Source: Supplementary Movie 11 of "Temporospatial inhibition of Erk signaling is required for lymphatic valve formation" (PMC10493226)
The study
The authors use reporter fish, mutants and MEK inhibitors to ask how Erk signalling relates to the formation of valves in zebrafish lymphatic vessels.

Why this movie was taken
To follow Erk activity in single lymphatic endothelial cells of a live larva, Tg(gata2aECE:ERKKTR;gata2aECE:nls-mCherry), with no drug treatment stated. Green is the ERK-KTR biosensor: more in the cytoplasm means higher Erk activity, more in the nucleus means lower. Magenta is nls-mCherry, marking nuclei; overlap looks white. Top: merge, with an enlargement of the white-arrow cells at right. Bottom left: green alone; bottom right: magenta alone. White arrows mark cells in the facial collecting lymphatic vessel (FCLV); the yellow arrow marks one in the anterior lateral facial lymphatic vessel (aLFL). Filming starts at 72 hours post-fertilisation, at 40 min intervals by the methods; the clock runs from 0:00:00 to 5:20:02. Scale bar 15 µm.

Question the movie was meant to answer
Does the distribution of the Erk biosensor within individual cells change over this period, and does it differ between the two vessels?

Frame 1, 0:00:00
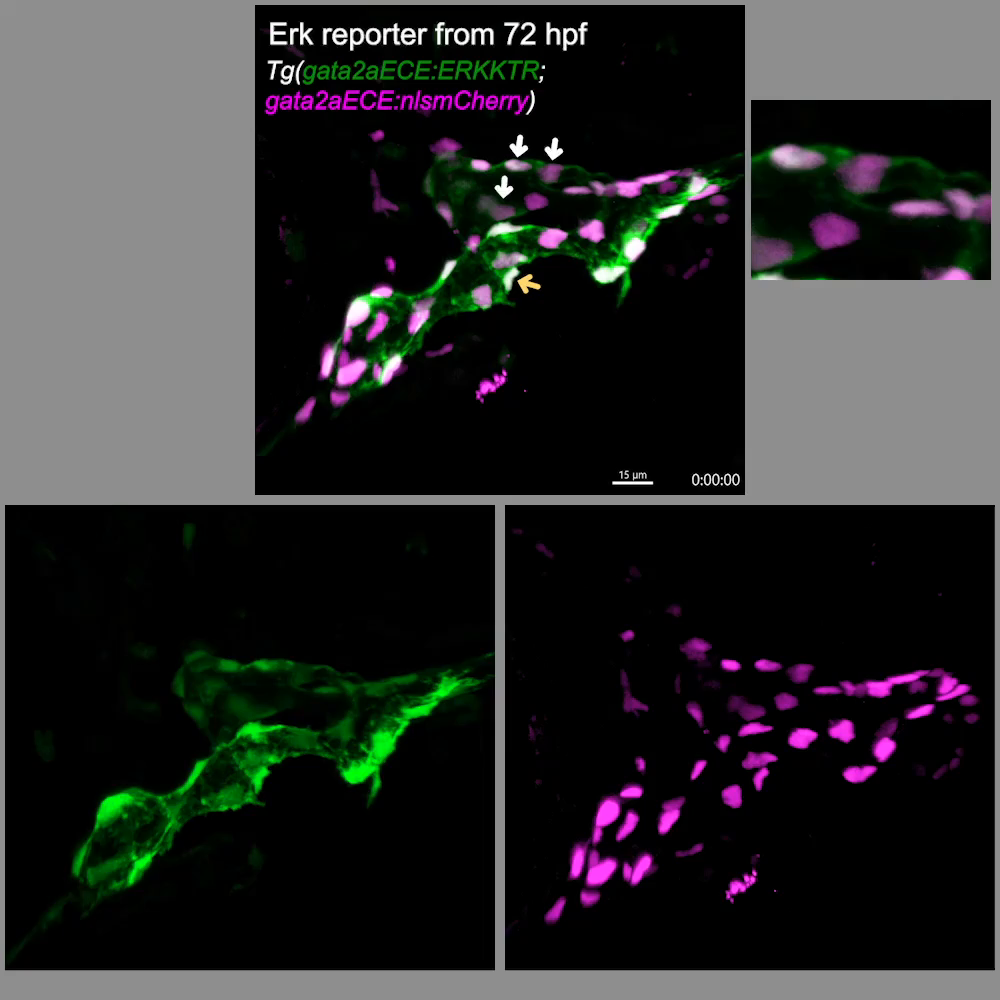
Two connected lymphatic vessels in the larval face are lined by thin endothelial cells, each carrying a live readout of its own Erk activity. In lymphatic endothelium, Vegfc acting through Vegfr3 is a well-known route to Ras-Raf-MEK-Erk signalling. Active Erk phosphorylates the KTR, weakening its nuclear import and favouring export; when Erk falls, phosphatases reset the sensor and it returns to the nucleus. The nucleus-to-cytoplasm balance therefore reports activity, while total brightness mainly reflects expression and cell thickness. The movie asks whether that balance shifts in single cells as the larva passes 72 hpf, and whether FCLV cells, in a vessel where a valve may be forming, behave differently from aLFL cells. In other work, facial valve cells express a gata2a reporter from about 3 days and condense into a valve from about 4 days (PMC9299638).

At the start, Erk activity already appears to vary between neighbours. In the FCLV, the first marked cell along the upper wall has a nucleus where KTR clearly overlaps nls-mCherry, suggesting lower activity, whereas the second has a mostly mCherry nucleus, consistent with more sensor in the cytoplasm. The third arrow points at two partly overlapping nuclei: the brighter one beneath the arrow is also mCherry-dominated, while a dimmer one behind it is richer in KTR. The marked aLFL cell has a strongly KTR-positive nucleus, suggesting low Erk, although in a projection cytoplasm above or below a nucleus can mimic this. The aLFL's stronger overall KTR signal does not itself mean higher Erk activity.

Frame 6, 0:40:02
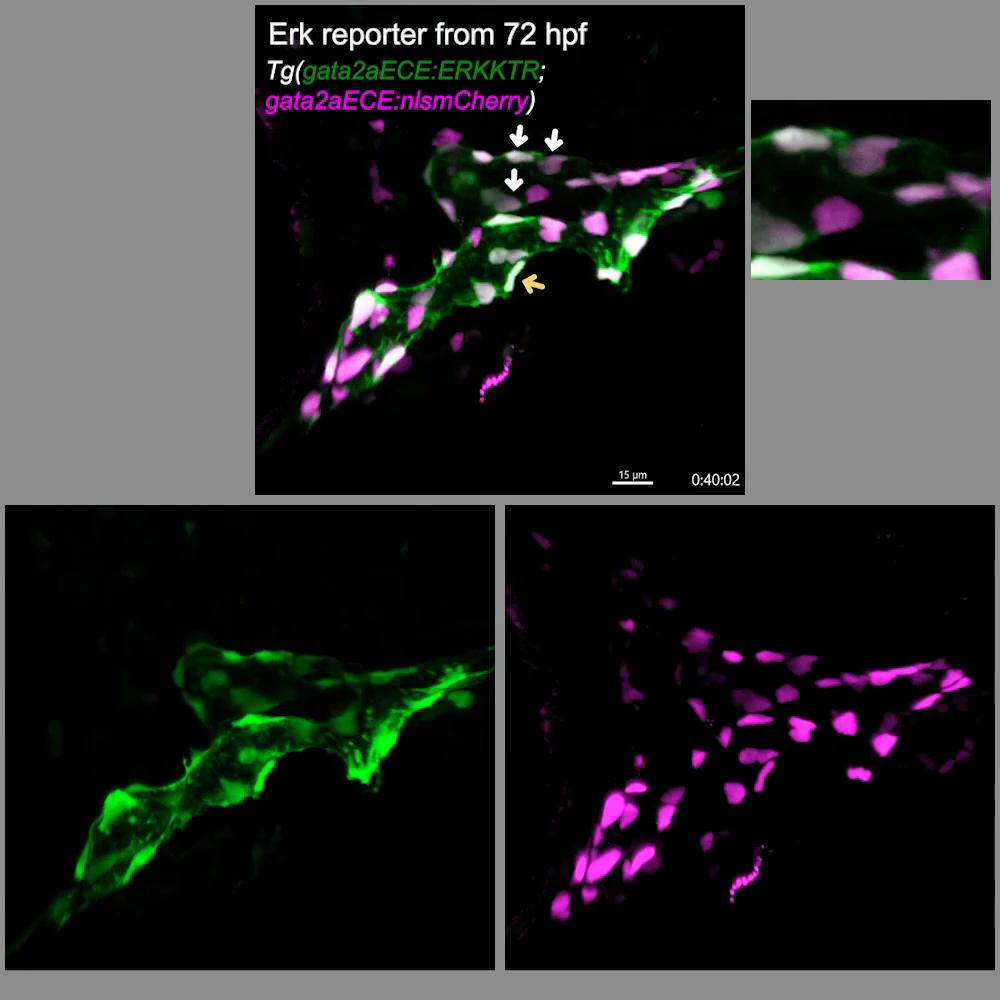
Some FCLV endothelial cells seem to be lowering their Erk activity. KTR rises relative to nls-mCherry in all three marked nuclei: by about a quarter to a third in the first and second, and by more than half in the third, which goes from mCherry-dominated to an even balance. The unmarked neighbour beside the third barely changes and stays mCherry-dominated, which argues against a uniform brightness change and suggests cell-by-cell regulation. Reduced Vegfr3 input or stronger phosphatase feedback could underlie this, but neither is visible here. Endothelial KTR in zebrafish responds within 15 minutes of wounding (PMC8175085), so 40 minutes is ample time. The tissue also shifts by about 3 µm, so a change in depth or overlap could contribute and the trend needs to persist.

The marked aLFL cell keeps a strongly KTR-positive nucleus, now longer and thinner, with its KTR-to-mCherry balance unchanged, suggesting that its Erk remains low. Two unmarked aLFL nuclei next to it, however, gain KTR by about a third or more, as much as the first two marked FCLV cells, so the change is not FCLV-specific. Farther along the aLFL, a pointed protrusion has shortened, leaving finer projections, probably through cytoskeletal remodelling.

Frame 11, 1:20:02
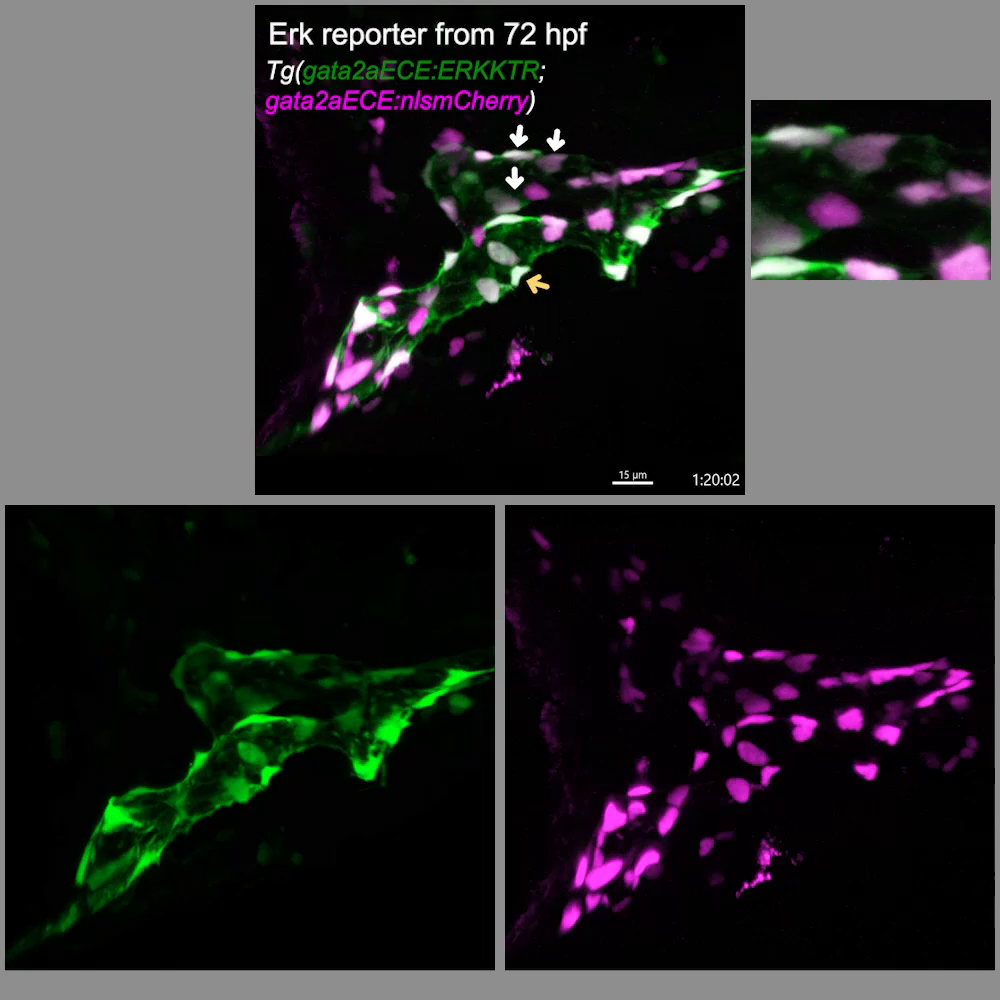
The low-Erk readout in the FCLV is now holding rather than deepening. The first marked cell still has a pale, KTR-rich nucleus, the second remains intermediate, and the third keeps clear KTR overlap. Their unmarked neighbour remains mCherry-dominated, so the difference between adjacent cells has lasted another 40 minutes. Because KTR can relocalise within minutes, this suggests a fairly stable signalling state, although sampling this sparse would miss brief Erk pulses.

The aLFL also contains low-Erk cells. The marked cell's nucleus has shortened from a curved rod into a compact wedge but remains KTR-positive. Just inside the wall, a neighbouring nucleus now appears as a broad oval, with KTR brighter than in the surrounding cytoplasm, one of the clearest low-Erk readings here. These shape changes probably reflect endothelial cells flattening or turning as the wall remodels; fine spikes along the aLFL's upper edge have also retracted. Low Erk is therefore still not unique to the FCLV.

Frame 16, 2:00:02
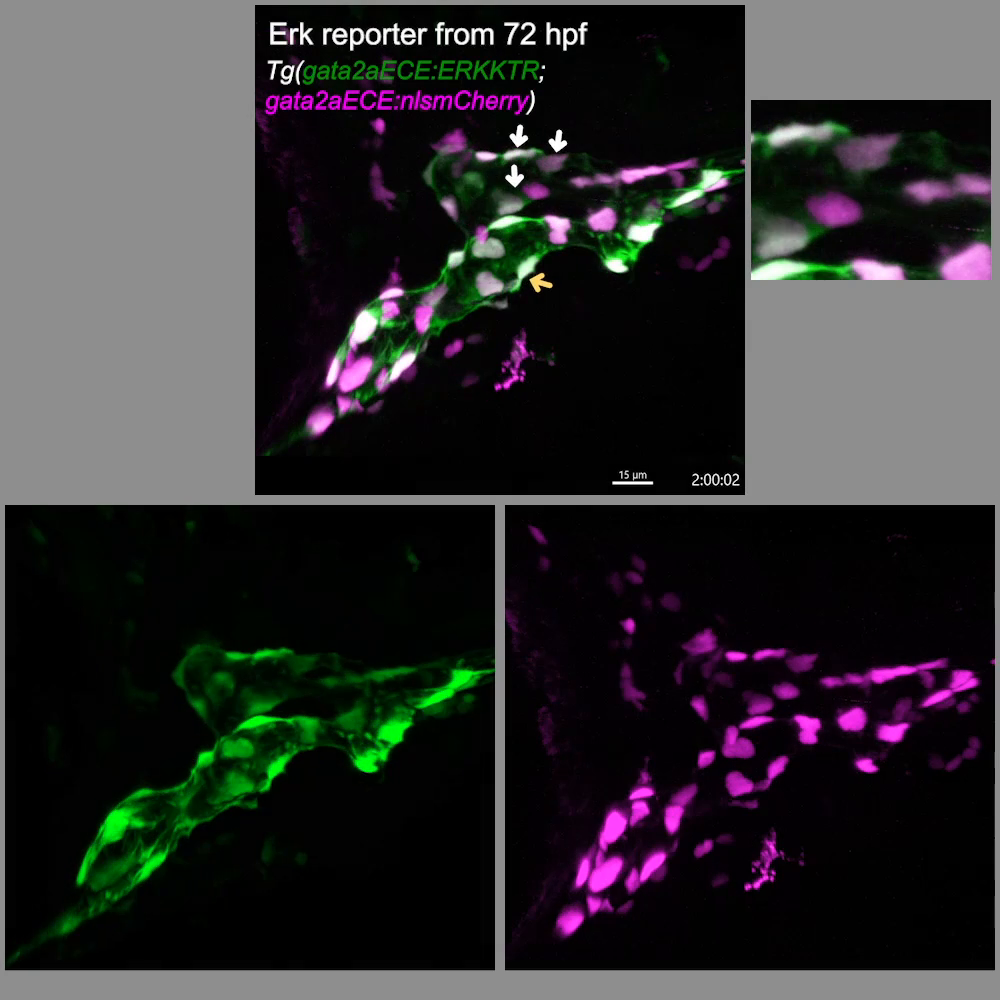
The marked FCLV cells are holding their low-to-intermediate Erk state while the aLFL next to them keeps remodelling. The first FCLV nucleus remains KTR-rich, the second intermediate, and the third evenly balanced between KTR and mCherry, while its unmarked neighbour stays mCherry-dominated. That contrast has now lasted through four time points, making a passing focus shift a less likely explanation and favouring differences in signalling set cell by cell, though their source is not visible.

In the aLFL, the marked cell's nucleus has stretched from a compact wedge into a rod along the wall, yet stays KTR-rich, so its low-Erk reading does not track its shape. The oval nucleus inside the vessel has moved about 5 µm toward the upper wall, partly beneath a small mCherry-rich nucleus, and keeps its KTR. A second KTR-bearing nucleus, lying beside the marked cell near the lower wall, is now broad and somewhat heart-shaped and has lost a little KTR. Farther along, the pointed corner has blunted and its nucleus flattened into a crescent, while at the opposite end the wall bows outward more smoothly. Cytoskeletal tension or lumen pressure could probably drive this; neither is measured here.

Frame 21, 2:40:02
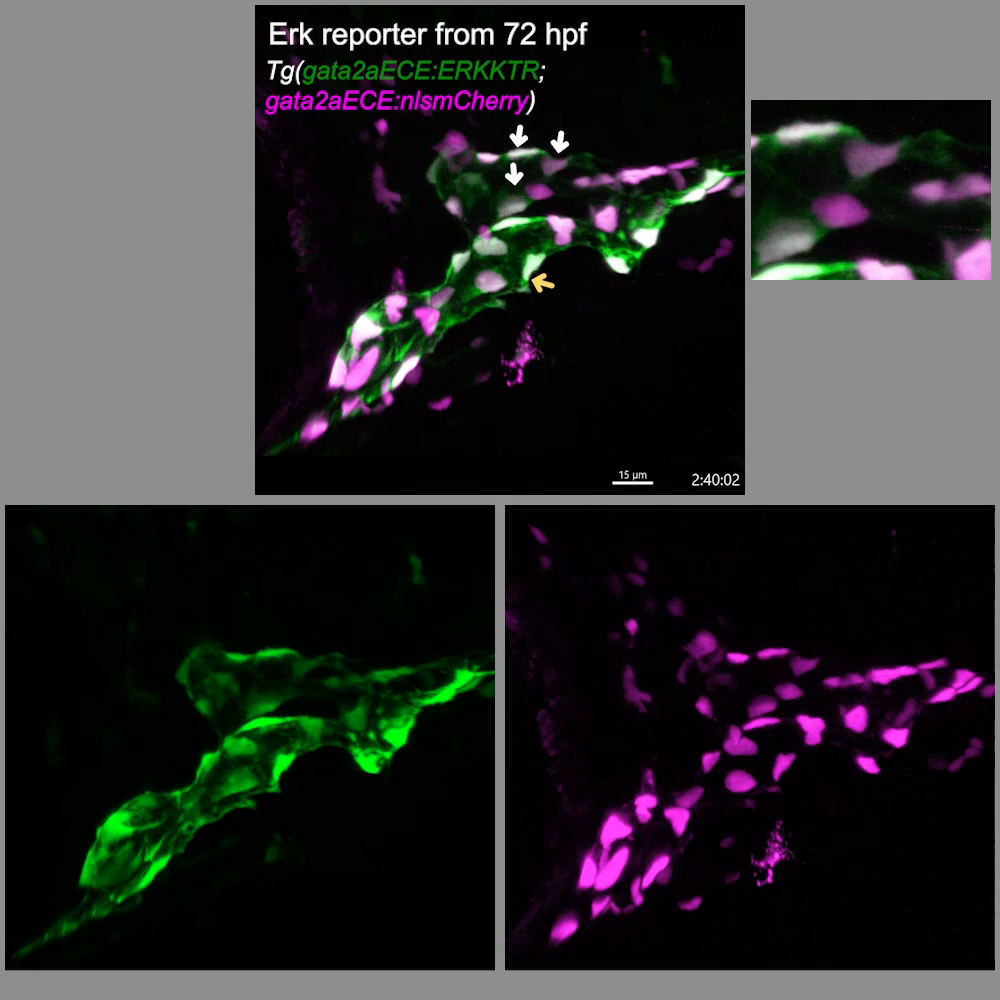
The FCLV endothelial cells are still holding their separate Erk states. The first and third marked nuclei stay KTR-rich, while their unmarked neighbour remains mCherry-dominated. The second stays intermediate, with no measurable change in its KTR-to-mCherry balance. The marked nuclei have gained little KTR since 0:40, so the early shift looks mainly like a step to a plateau rather than a progressive decline in Erk.

The aLFL is changing in shape and, in one cell, probably in signalling. The marked cell's nucleus has shortened again from a rod into a wedge, reversing its last change, and stays KTR-positive. The heart-shaped nucleus beside it, near the lower wall, has become a smooth oval and has lost KTR relative to mCherry for a second interval in a row, suggesting a modest Erk rise; the KTR-rich nucleus near the upper wall, a different cell, does not follow. Toward the far end of the aLFL, nuclei have shifted and become more angular as the wall bulges, probably as cells rearrange around a changing lumen.

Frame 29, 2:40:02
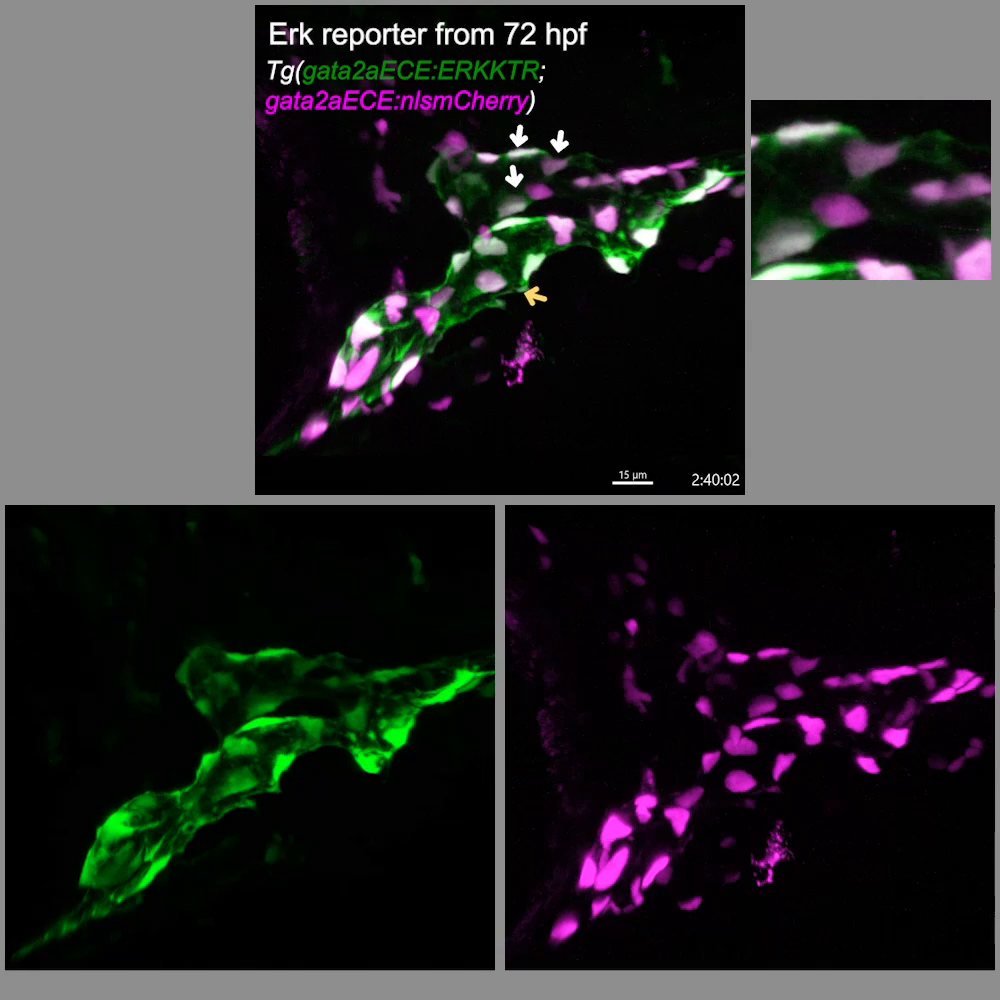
The lymphatic endothelial cells show no new response here, because the clock still reads 2:40:02 and the same time point is being held. In both vessels, nuclear shapes and the balance of KTR to nls-mCherry are unchanged. This is therefore not further evidence that the FCLV plateau persists, and the slightly pinker second FCLV nucleus still cannot be called a rise in Erk. The arrow marking the aLFL cell now points lower along the wall, but the wedge-shaped, KTR-rich nucleus has not moved, so this is a shift in annotation rather than cell migration.

The held view does show that Erk readouts are mixed within the aLFL too: along its upper wall, a notched nucleus is mCherry-dominated, while the flattened nucleus beside it is KTR-rich. Differences between neighbours are therefore not special to the FCLV, although KTR in overlying cytoplasm could exaggerate them in this projection.

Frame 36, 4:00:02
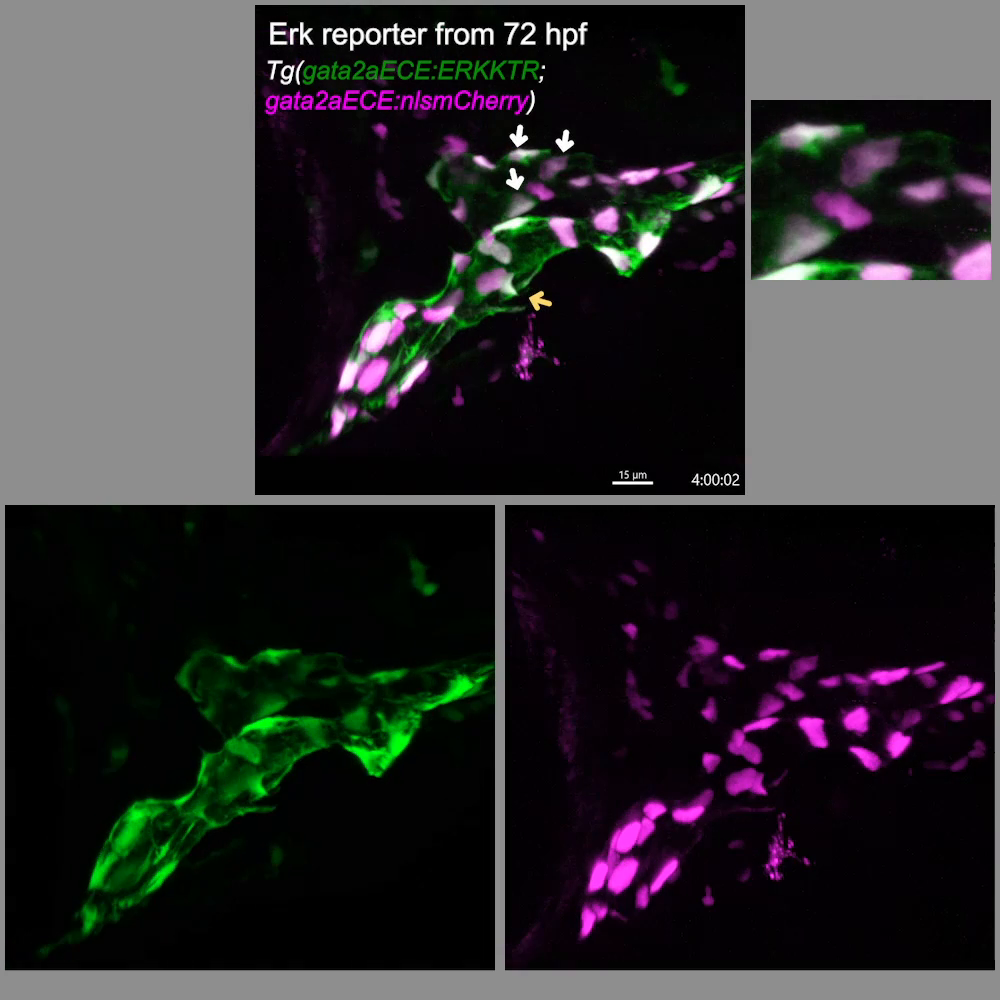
The FCLV endothelial cells are keeping their distinct Erk states while the aLFL around its marked cell is being actively reshaped. Through 3:20 and 4:00, the first FCLV nucleus stays KTR-rich and the third, now more triangular, keeps an even balance of KTR and mCherry. The second drifts only marginally back toward mCherry and stays above its starting level, and the unmarked neighbour remains mCherry-dominated, which together support a plateau.

In the aLFL, the marked cell's nucleus first tilts, then by 4:00 draws up against or over the neighbouring oval nucleus, ending in thin points. It still looks KTR-positive, although the overlap makes this less certain. The oval nucleus is now clearly mCherry-dominated, its KTR balance back near where it began at 0:00, strengthening the case for an Erk rise there after a temporary dip. Just below, a thin process that was a blunt stub at the wall extends about 5 µm by 4:00, probably an actin-driven protrusion. A branched, granular mCherry-positive cluster outside the vessel has crept toward the aLFL since the start and now sends an arm to within about 3 µm of that process; it is possibly a macrophage. The pointed corner farther along has re-formed, and nuclei at the opposite end have repacked as its tapered tip shortened.

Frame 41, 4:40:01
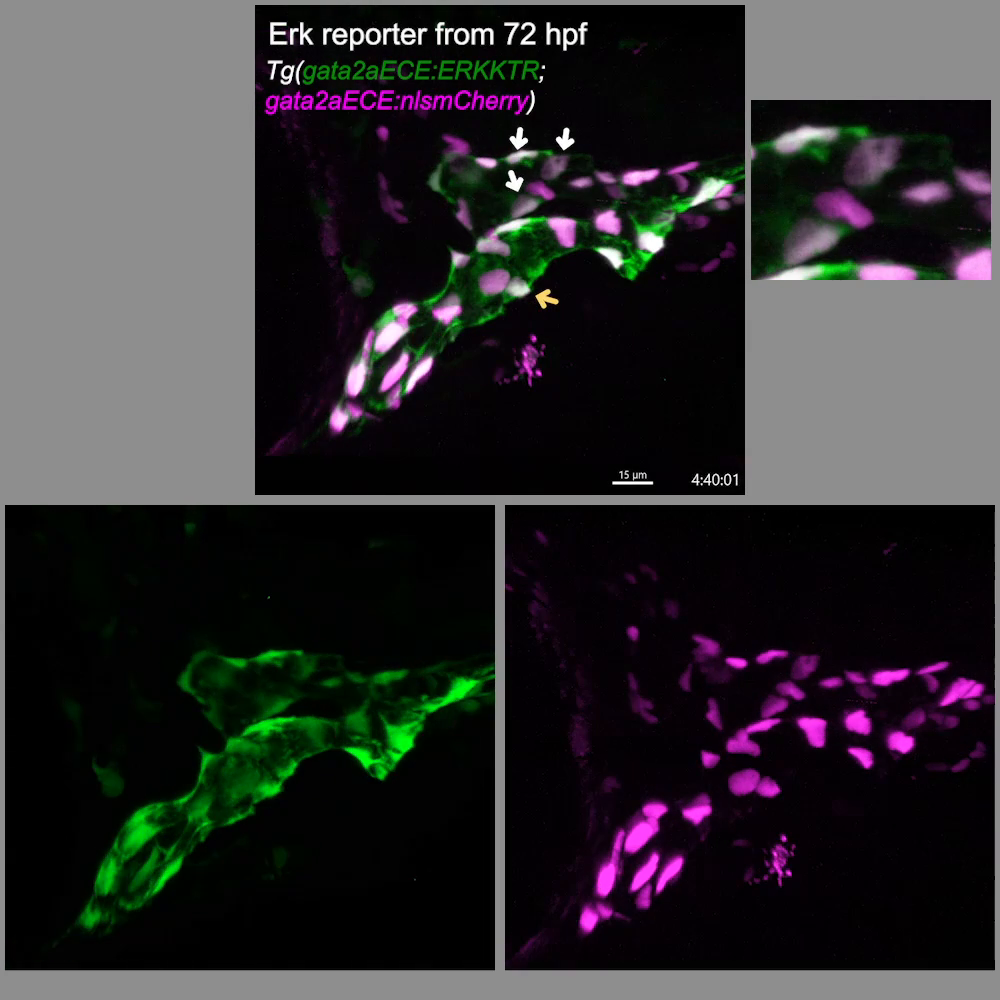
The marked aLFL cell has drawn in and rounded up while still reading low Erk. Its nucleus, pulled into thin points against the oval nucleus at 4:00, is now a compact, separate body beside it and remains KTR-rich, if slightly less so than in its rod and wedge forms; this removes most of the doubt the overlap had raised. The thin process below has retracted by about 7 µm to a stub, so it was probably a short-lived actin-based probe rather than the start of a sprout, and the granular cluster has drawn back from the wall too. The oval nucleus stays mCherry-rich. The other neighbour, near the upper wall, has also lost KTR over this interval, so both unmarked cells that had gained KTR early are back near their starting balance. At the aLFL's tapered end, nuclei have become slimmer and spread apart, probably as cells rearrange around the lumen.

The FCLV cells largely hold their plateau: the first nucleus stays KTR-rich, the second gains a little KTR, and the unmarked neighbour is mCherry-dominated. The third loses some KTR but stays well above its start. Low-Erk cells persist in both vessels, but the early KTR gain has lasted in the marked FCLV cells and faded in these two aLFL cells, a possible difference that rests on very few cells.

